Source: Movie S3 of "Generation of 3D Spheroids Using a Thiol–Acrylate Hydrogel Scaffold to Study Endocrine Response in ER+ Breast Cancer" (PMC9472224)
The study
The authors use a two-layer PDMS microfluidic device to enclose MCF-7 cells (a human ER+ breast cancer line) in thiol–acrylate hydrogel droplets carried in Novec 7500 oil. The droplets are directed to an array of circular traps beneath the flow channel, for later 3D culture and drug tests.

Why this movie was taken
It documents the step between droplet loading and culture. By protocol, oil without surfactant is run for about 60 min while the gel polymerises, then growth medium is infused for 10 min at 1000 µL/h. Transmitted-light greyscale view from above, with no fluorescent marker apparent; single panel. The circles are traps, nominally 150 or 300 µm wide; by the scale bar this appears to be the 300 µm array. The cells are presumably untreated MCF-7, but the movie's caption does not say so. Scale bar 200 µm. Frame interval and playback speed are not stated, and no clock is printed.

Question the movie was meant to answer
What happens to the fluid in the channel, and to the traps and their contents, when medium is infused into the oil-filled device?

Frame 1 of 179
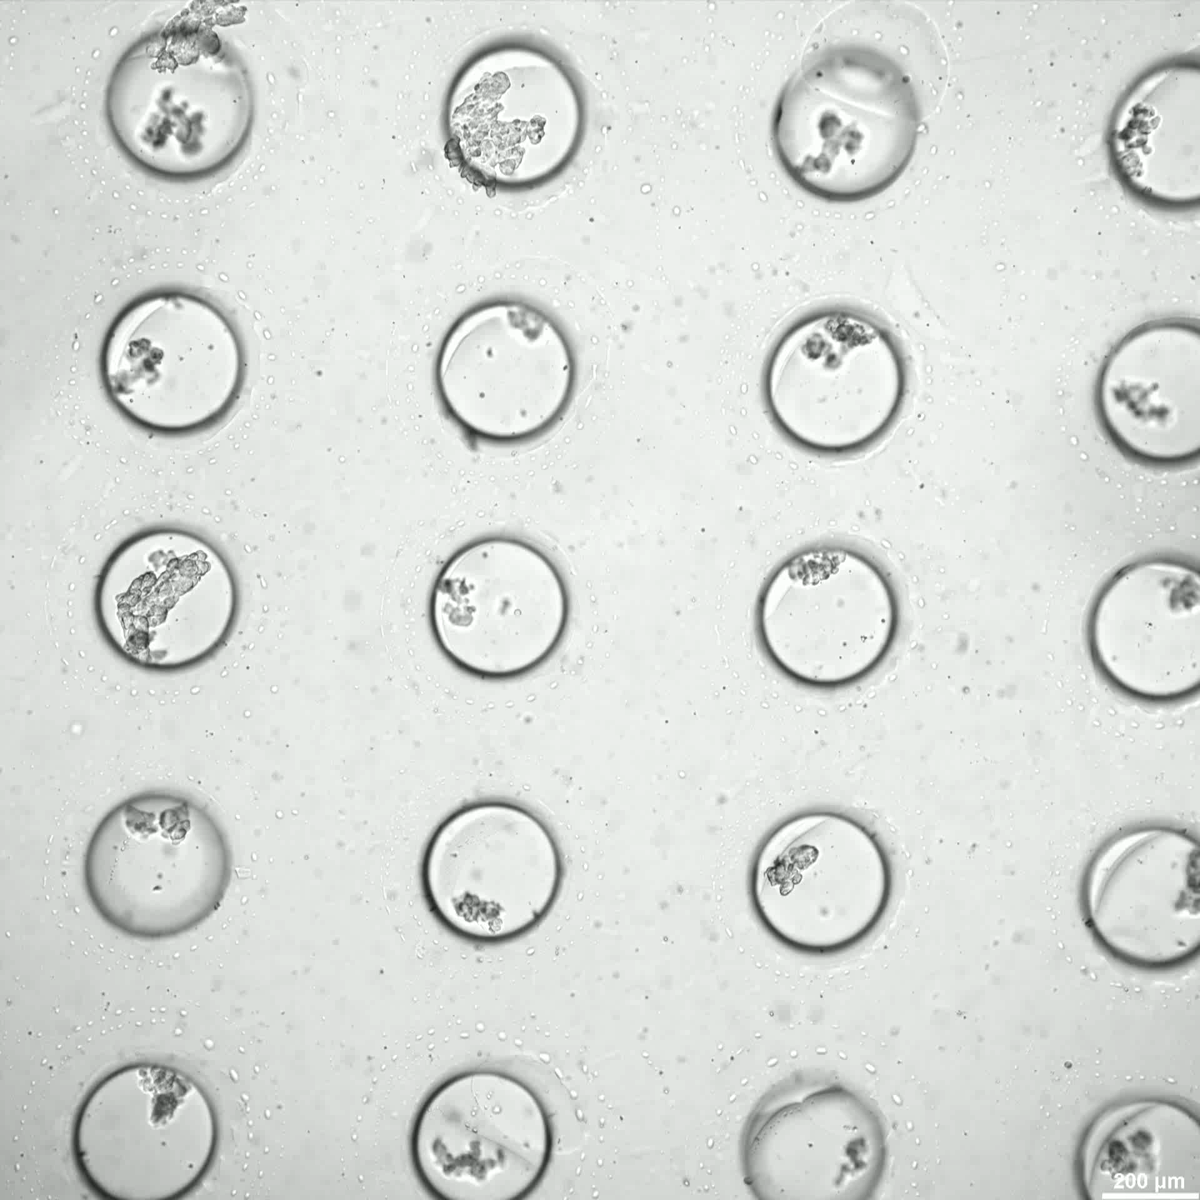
MCF-7 breast cancer cells sit here in small hydrogel droplets, each held in a circular well about 300 µm wide beneath a shared flow channel. These epithelial cells normally adhere to one another through E-cadherin, and nearly every trap in view holds a clump, from a few rounded cells to several dozen, rather than evenly dispersed single cells. The companion loading movie shows cells already grouped inside droplets still floating in oil, so the clumps are probably aggregates carried in with the droplets, not spheroids grown in place. Some clumps are sharp and others blurred, so the cells lie at different depths.

The thiol–acrylate gel should hold the cells while letting nutrients and drugs diffuse through. Fluorinated oil carries oxygen well but hardly dissolves glucose, amino acids or salts, so each droplet is cut off from fresh aqueous supply until medium replaces the oil. The experiment asks whether that exchange can happen without dislodging the gels.

No front crosses this field, so the channel fluid has to be inferred, and it is probably already medium. Droplets in oil have bold outlines in the loading movie, whereas gel overhanging the wells here shows only as faint pale edges, as expected when gel and its surroundings nearly match optically. The strong dark rims are then mostly well walls; curved lines inside several wells may be gel edges, and the greyer wells may hold differently seated droplets. Two clumps along the top row extend past their trap edges, making them likely candidates for washout. Tiny beads ringing the traps are residual droplets, perhaps of oil left behind. Cell viability cannot be judged without a stain.

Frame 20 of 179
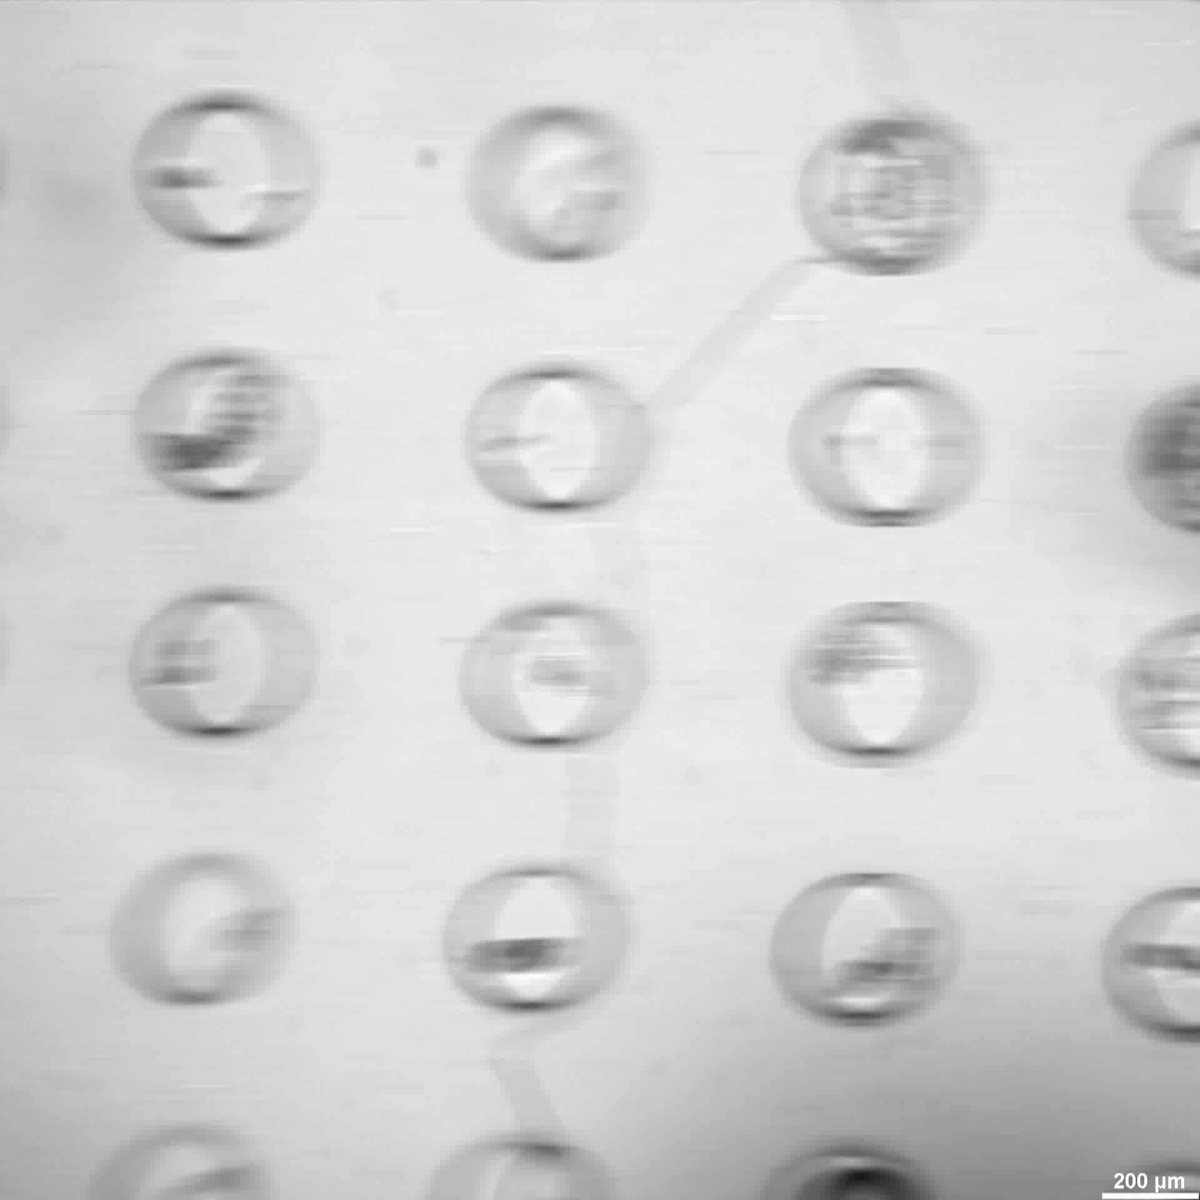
The oil–medium boundary has probably come into view: a faint line crosses the channel and bends from trap to trap, meeting their edges instead of running straight. An interface between immiscible fluids would do this if capillary forces held it briefly at each trap rim or protruding droplet, while the stretches between spanned the open channel. Which side is medium cannot yet be told, and a single view does not show the front advancing.

The MCF-7 clumps and their droplets stayed in place through the first part of this interval, with no front nearby. The whole array then swept sideways together as the stage was moved, probably to find the front, so the stretched trap outlines are motion blur, not deformed gels or flowing cells. These are probably different traps from those described earlier, so the fate of the two overhanging clumps is unknown. Most traps here still appear to hold dark, cell-like material, but the blur hides whether any cells have shifted.

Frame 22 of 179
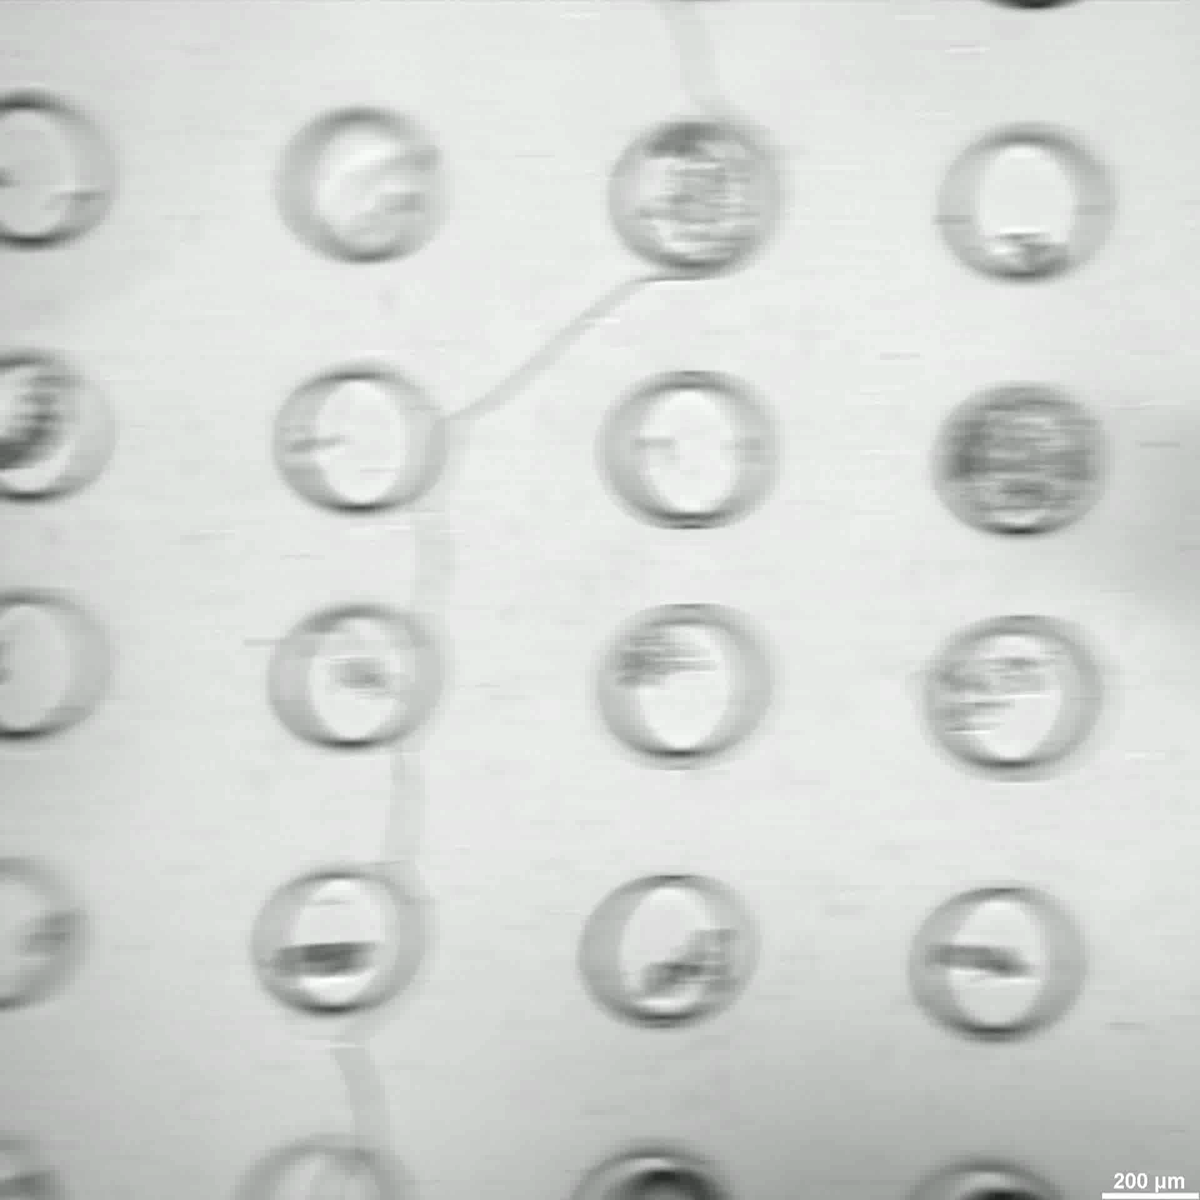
The boundary is holding its place on the traps. The array moves across the view between these frames, and the line moves with it, still meeting the same trap edges, including that of the cell-filled trap near its upper end. That strengthens the reading of an oil–medium interface pinned at rims or droplet caps. Pinning would let pressure build until a segment breaks free and jumps to the next trap, but no jump occurs here, and the flow direction remains unknown. The interval may also be too short to reveal slow creep.

The MCF-7 clumps keep their positions within their traps on both sides of the line, so there is no sign of washout, although residual motion blur would hide small shifts. Newly visible traps ahead of the stage movement show how uneven loading was: one is packed with cells across its width, while its neighbour holds a small clump against the wall. Packed droplets will probably have the steepest nutrient demand once medium arrives.

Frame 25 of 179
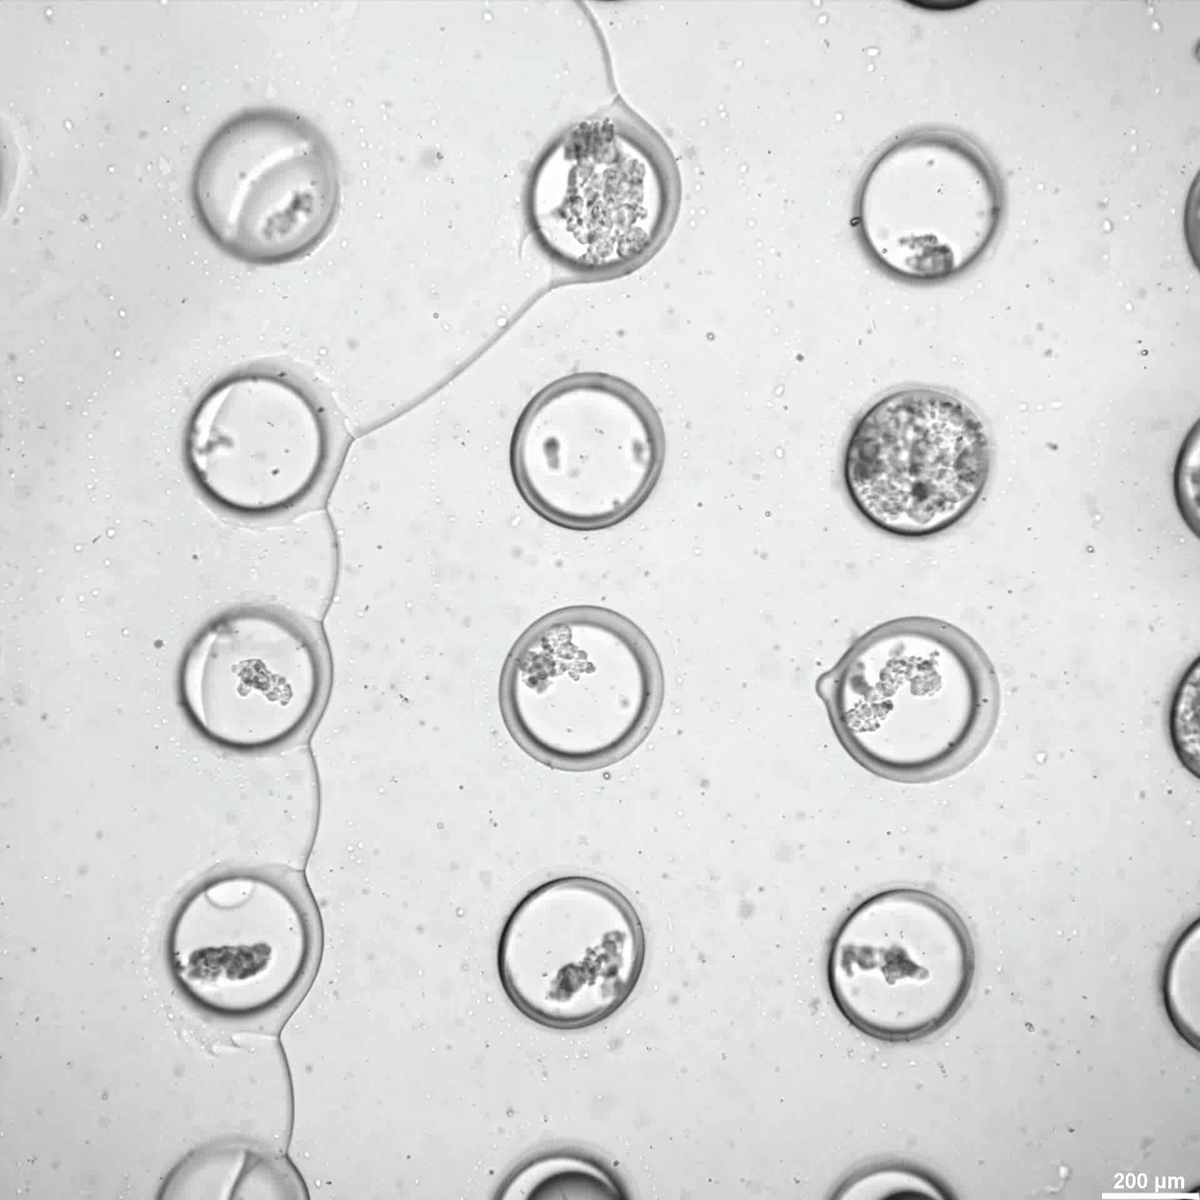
The oil–medium interface is still pinned on the trapped droplets, and with the stage at rest its shape hints at which side is medium. The boundary meets the same traps as before, wrapping their far edges and drawing into cusps where it joins the rims. Its short segments between traps bow toward the intact, evenly rimmed droplets, as expected if the phase behind has higher pressure. Several traps behind the line contain curved internal boundaries, probably oil pockets or partly displaced droplet surfaces. Medium is therefore probably on that side, merging with the aqueous gels as it pushes oil away, although no advance is visible yet and gel edges could make similar arcs.

The MCF-7 clumps now resolve into rounded, touching cells and keep their places within their traps, even where the interface passes around them. Gel or adhesion to the trap could be holding them. The boundary shows no resolvable movement beyond the shared stage shift.

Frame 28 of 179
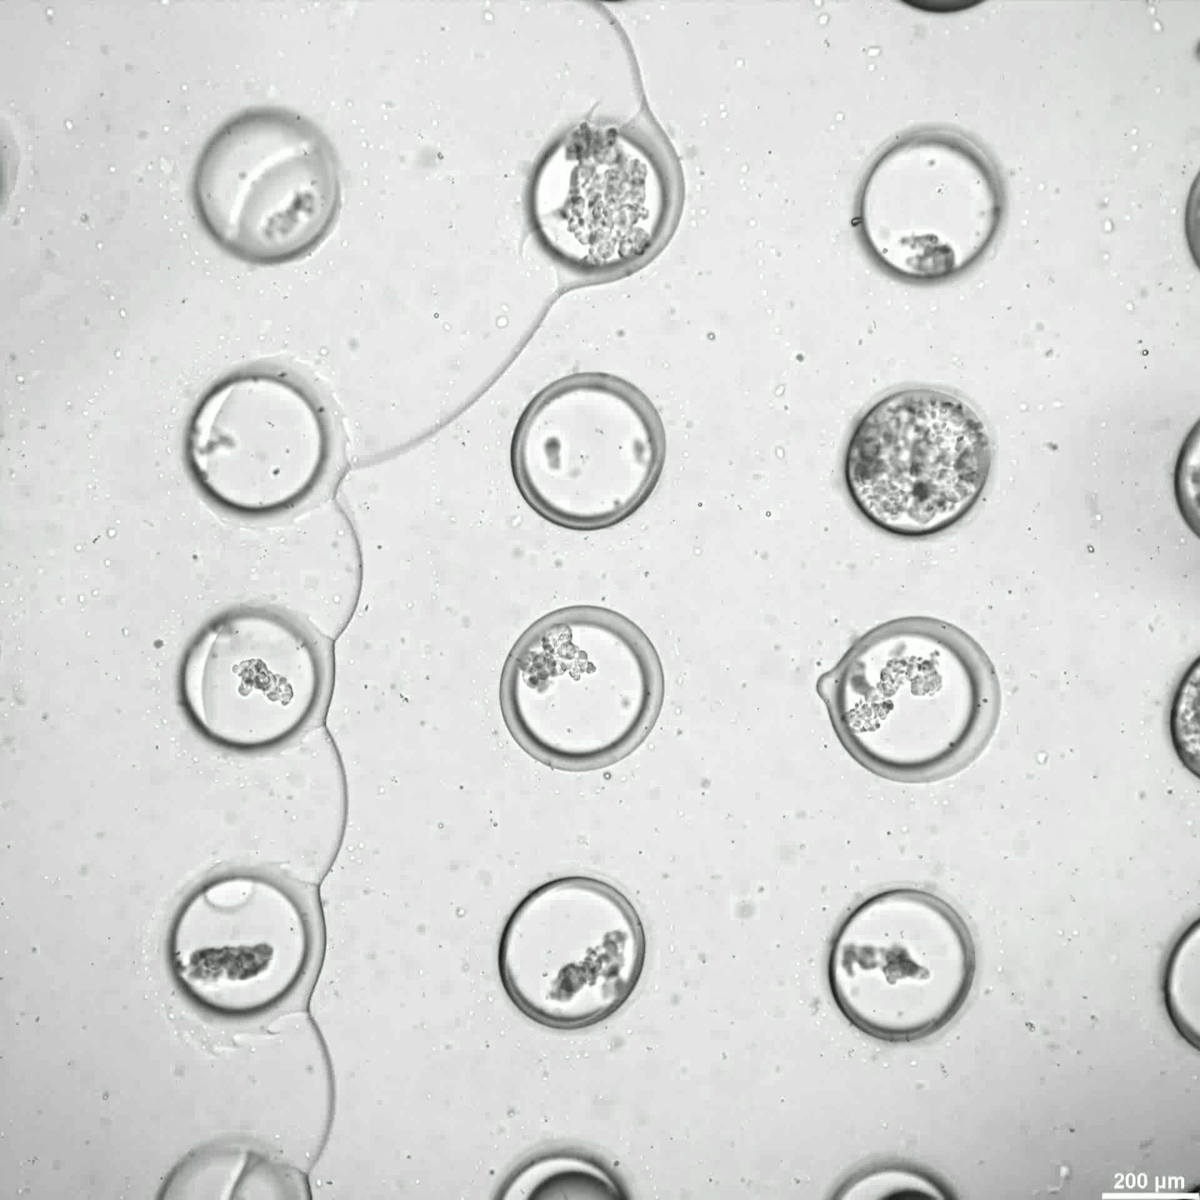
The medium front is now advancing, displacing oil from between the traps while its edges stay held at the droplets. With the stage still, the free segments bulge roughly 20–50 µm further toward the intact droplets, and their attachment points slide around the trap rims. This strengthens the view that medium lies behind the front. Fluorinated oil wets PDMS readily, and a later study using this device also rendered the channels fluorophilic with Aquapel (PMC12177710), so medium probably needs this extra pressure to push the oil out.

At the sparsely filled trap second from the top, the two attachment points close in on each other, shortening the stretch where the droplet still faces oil. Neither this trap nor any other has fully released the front. Faint slivers left along swept rims are probably oil film or gel edge.

MCF-7 clumps beside the moving line keep their arrangement, including the cells packed near their trap's edge, so gel or adhesion withstands this stage of the exchange.

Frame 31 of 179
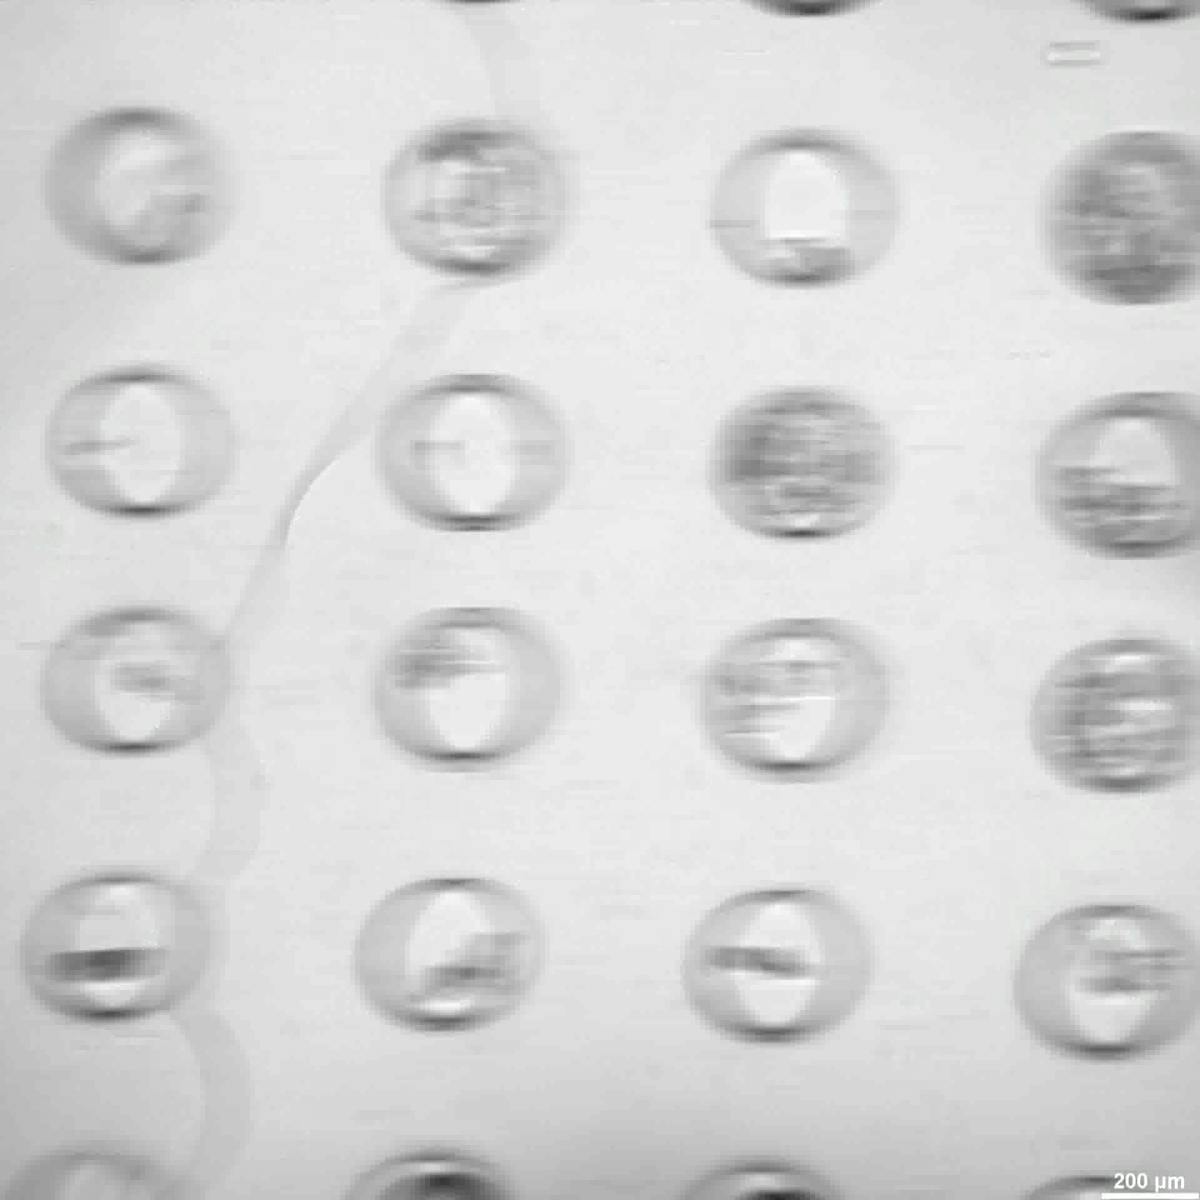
The medium front has snapped free of the sparsely filled trap, second down in the nearest column, turning the slow narrowing of its attachment into a rapid jump. The frames between the last note and this one only repeat the same image, so the release falls within a single image step. The interface now bypasses that droplet, running from the packed trap above to the trap below, roughly 200 µm ahead of its old anchor relative to the array. Stage motion smears the traps, yet the freed stretch is unusually sharp, probably because it is recoiling forward against that motion. Capillary tension likely pulls it straight once the two attachment points meet, while its neighbours still hold.

Medium, if correctly assigned to the trailing side, now surrounds the exposed top of this droplet. Small nutrients should then diffuse through the gel within minutes, though none of that is visible.

Its small MCF-7 clump remains against the same wall, and the packed clump stays in its trap. No washout accompanies the release, but blur hides small shifts.

